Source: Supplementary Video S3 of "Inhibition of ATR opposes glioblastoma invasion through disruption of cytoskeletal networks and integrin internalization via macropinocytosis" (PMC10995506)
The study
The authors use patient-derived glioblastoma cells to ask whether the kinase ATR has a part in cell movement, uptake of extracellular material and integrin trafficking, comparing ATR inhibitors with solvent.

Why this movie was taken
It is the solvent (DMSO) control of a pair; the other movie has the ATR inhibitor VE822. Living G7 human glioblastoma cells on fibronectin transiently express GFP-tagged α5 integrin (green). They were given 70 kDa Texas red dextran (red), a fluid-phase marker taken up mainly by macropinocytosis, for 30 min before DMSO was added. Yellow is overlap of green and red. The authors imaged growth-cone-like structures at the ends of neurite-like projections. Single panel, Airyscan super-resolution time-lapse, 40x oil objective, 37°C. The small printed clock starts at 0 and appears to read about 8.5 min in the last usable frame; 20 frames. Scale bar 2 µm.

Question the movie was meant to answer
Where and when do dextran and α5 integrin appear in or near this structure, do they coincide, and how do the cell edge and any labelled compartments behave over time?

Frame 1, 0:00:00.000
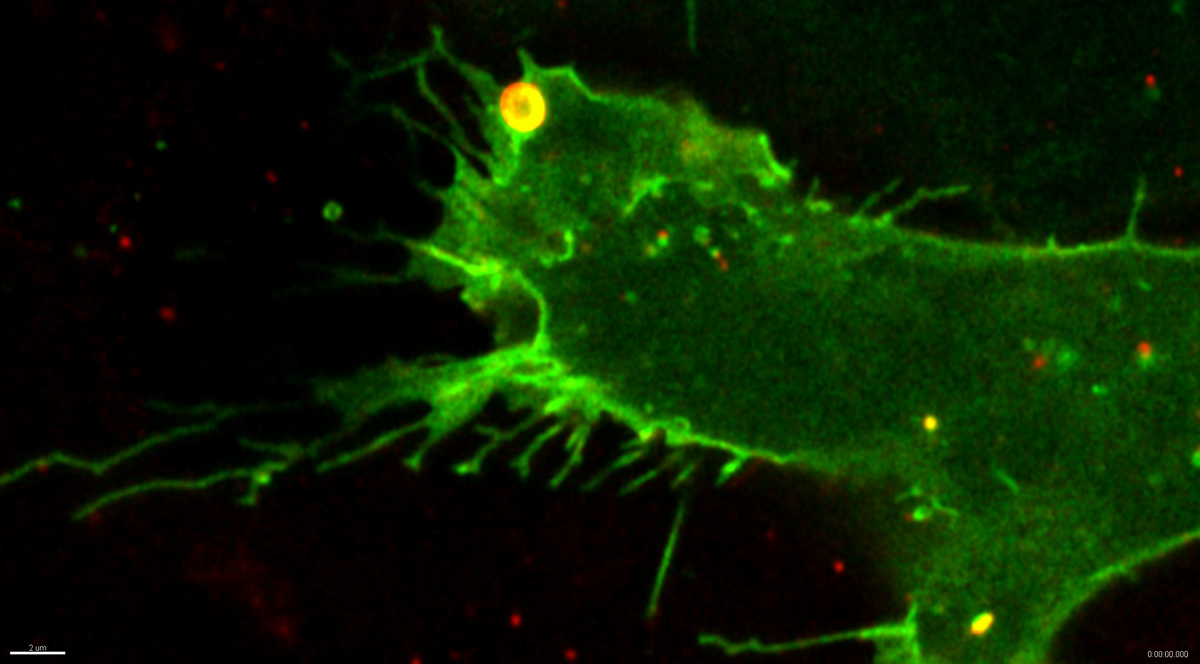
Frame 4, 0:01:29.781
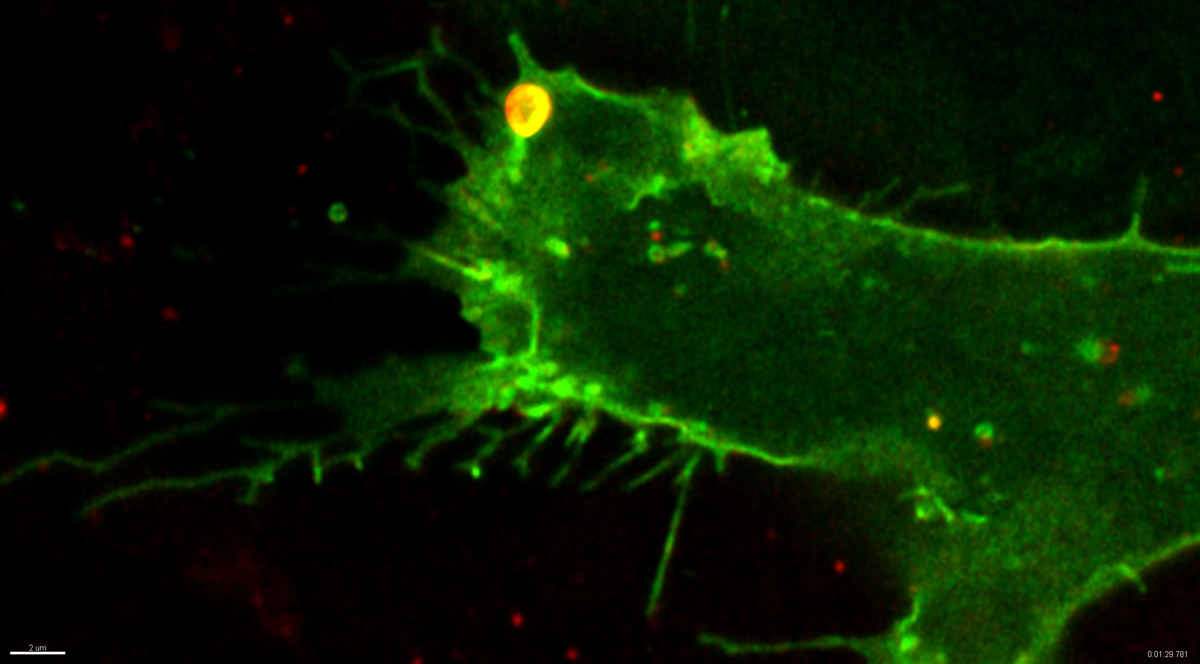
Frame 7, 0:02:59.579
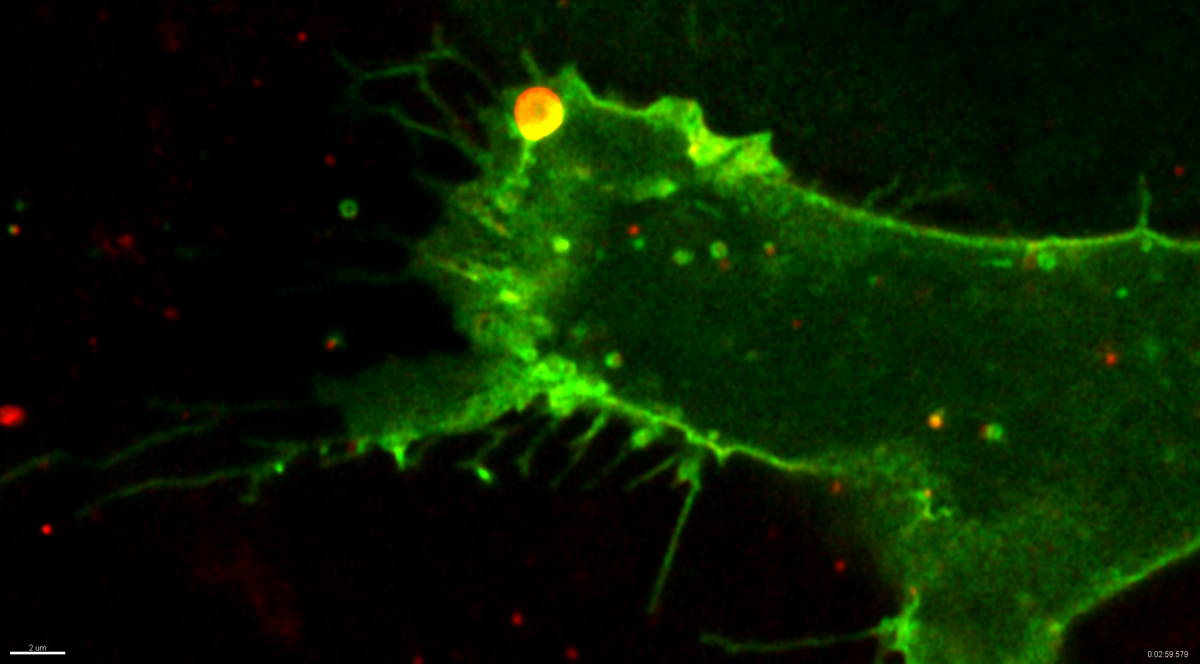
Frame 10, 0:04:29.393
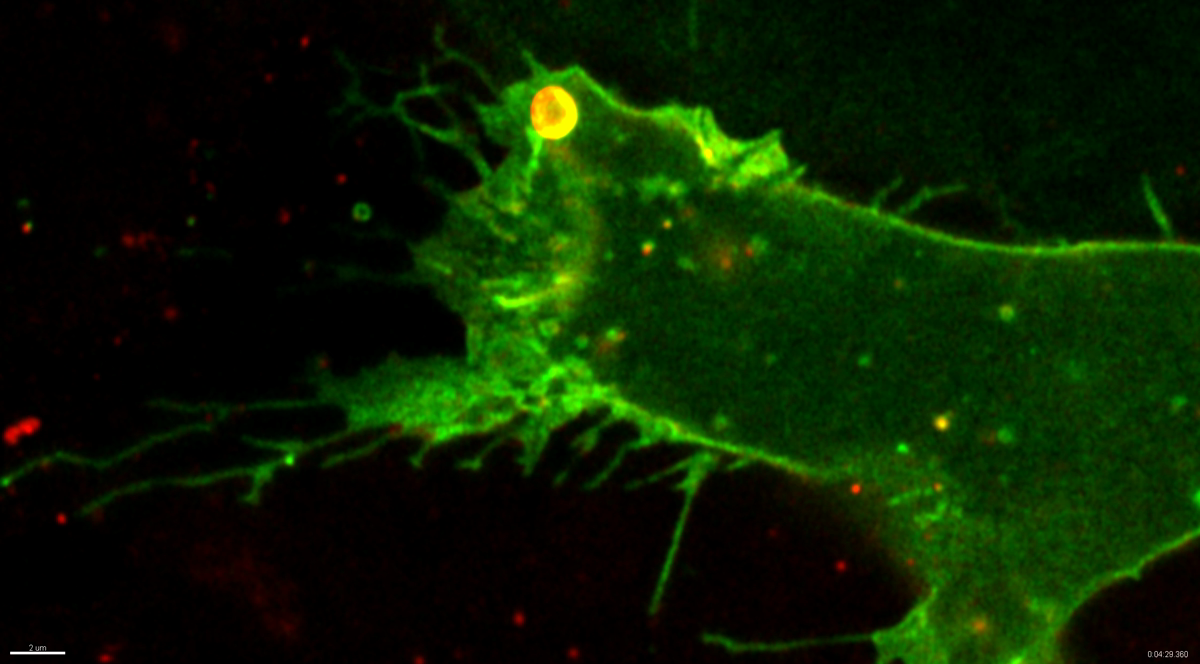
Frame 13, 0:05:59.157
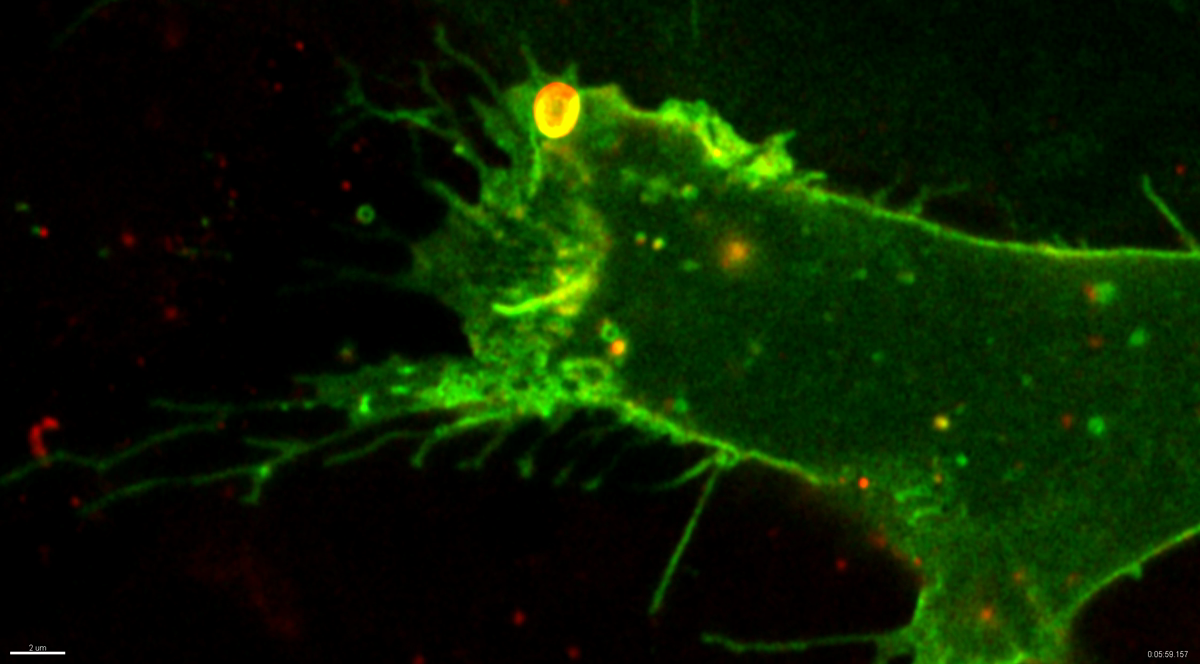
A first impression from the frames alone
External α5 ring and edge body move rearward together, as if mechanically linked. Seen: both shift about 1.6 µm toward the cell. By rough reading of the contact sheets, both move most between frames 6 and 10, slow between frames 10 and 14, then creep on, and their separation stays near 7 µm. Filopodia and dextran specks on the other side of the tip stay put, so whole-field drift is unlikely. Inference: both may ride the same faint fibre or the same strip of pulled fibronectin, so the front would be hauling on something well beyond its visible edge. The ring could be a migrasome-like vesicle or a remnant on a retraction fibre, which is a guess. The notes reported the ring's drift but not its matching timing with the body.

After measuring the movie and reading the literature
Ring ahead of tip drifts with other specks
In one movie of one glioblastoma cell, a small ring outside the cell and a bright body on its edge shift by about the same distance, but their steps do not match, and many other specks ahead of the tip drift the same way, possibly on an unlabelled neighbouring cell that cannot be seen.

What could not be tested comes first. This is one ring, one edge body and one cell. Nothing in the movie labels a neighbouring cell, actin or fibronectin, so any cause is inference.

The first reader saw an α5 ring outside the cell and a double-labelled edge body move rearward together and proposed a shared fibre or strip of matrix. The shift is real: after drift correction the ring moves 1.5 µm right and 0.7 µm down, the body 1.7 and 0.5 µm, and they stay about 8 µm apart with similar broad phases.

Lockstep is not shown. Step correlations are 0.09 and 0.27, no better than several shifted copies. A rigid follower tracked to one pixel would give 0.69-0.91, and static specks scatter by only 0.63 px. But nineteen steps leave a wide interval, -0.38 to 0.63 in x, so a loose link is not excluded.

The ring has company. With no assumed direction, 11 of 22 tracked objects ahead of the tip move faster than 2 px per frame, and all 11 go rightward. Shuffling the frames leaves 0.1 on average; reversing the movie reverses them. My earlier count of 14 came from a linker that favoured rightward motion. Specks fixed to the glass sit among the movers, and filopodia just below the ring do not shift rearward. This argues against drift and against a hauled sheet of matrix.

What carries the stream is unknown. The likeliest account, about 45%, is a thin unlabelled neighbour with retrograde flow. The gap ahead of the tip excludes dextran early on, like the known dim neighbour, and transfection was transient. Several results speak against it. Specks share steps only weakly (46 pairs, median r 0.08 and 0.29), and the ring follows the stream no better than it follows the body within error. Many movers start in the partly dextran-filled haze, a second dark corner also lacks dextran, the gap fills late, and motion is slower than in the comparison papers.

In the inhibitor movie no one-way stream appears (6 of 118 fast tracks, mixed directions), but no such neighbour is evident, so nothing follows about the drug.

The passages read do not report the ring or stream, and Figure 4D crops that area away. Rearward carriage of surface particles is well known. What is new is only the setting.

Verdict: matched net shift, coupling not shown, carrier unknown, low interest.

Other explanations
1. Fibre or fibronectin strip hauled by the GFP cell, about 8%. FOR: equal net shift, near-constant separation, coarse phases. AGAINST: step r=0.09 (interval -0.38 to 0.63); faint filopodia about 40-60 px below the ring stay within 2 px in x; fixed specks lie in the zone; the farther specks move faster. A slack or elastic link to the ring alone remains possible.
2. Thin, α5-poor or out-of-focus part of the same GFP cell, about 17%. FOR: faint filaments ahead of the tip. AGAINST: green in the gap 0.34 grey levels against 12.9-16.2 in the dim neighbour.
3. Loose debris in fluid flow or convection, about 10%. FOR: weak step sharing. AGAINST: slow persistent motion over minutes with no such flow on the open ground below, 0-3 of 8-11 tracks and those leftward.
4. Drift or distortion, under 2%: drift is at most about 5 px, static specks intermixed.
5. Mixed or unidentified causes, including intracellular vesicle traffic in an unlabelled cell, about 18%.
The ring's identity (migrasome, shed vesicle, remnant) is a separate open question: fitted radius about 4.8 px, i.e. peak-to-peak diameter about 0.36 µm; no marker.

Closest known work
NEAREST, PMC5299216 (opened in passages): beads on the lamellipodial surface of 3T3 cells are carried rearward at about 46 nm/s with actin flow, and flow slows in the lamellum. Same: particles carried rearward, slower inward. Differs: visible cell, placed beads, drug tests; here 3-10 nm/s and no visible carrier.
PMC2518865 (opened in passages): particles on filopodia and retraction fibres move at 2.2 µm/min with actin retrograde flow. Same: external particles carried toward a cell. Differs: carrier seen, drug-tested, about fivefold faster.
Abstracts only, not opened: PMC5674152 (integrins and migrasome formation; ring identity only); PMC12849310 (surface particles not following cortical flow in detached Dictyostelium; a caution); PMC9462884 (tensin3, fibronectin adhesions).
Left as new: only the setting, α5- and dextran-positive objects drifting ahead of one glioblastoma tip; no new mechanism is shown.

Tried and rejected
Ring-body coupling: raw, 3-frame smoothed (0.16, 0.23), lags -3 to +3 (best 0.34 at lag 2, a searched value), detrended paths (0.36 x, 0.06 y), and without the last three steps (0.22, 0.22): none shows lockstep. Two trackers agree on the net shift.
My first claim of 'at least 14' movers came from a linker with a built-in rightward guess; without it 11 of 22 remain. My first S4 test used a different linker; rerun with the same one it gives 6-8 of 116-119 fast tracks, whose direction follows the assumed prior, so probably mislinks. No unlabelled neighbour is evident in S4, so it cannot separate drug effect from absent neighbour.
My claim that ring tracks stream better than body is withdrawn: the difference is not resolved.
Upper-filopodia template matching failed after about frame 8 and is not used. The dextran-empty lower-left corner (51% zero pixels in frames 1-5, no green) shows that low haze alone does not identify a cell.

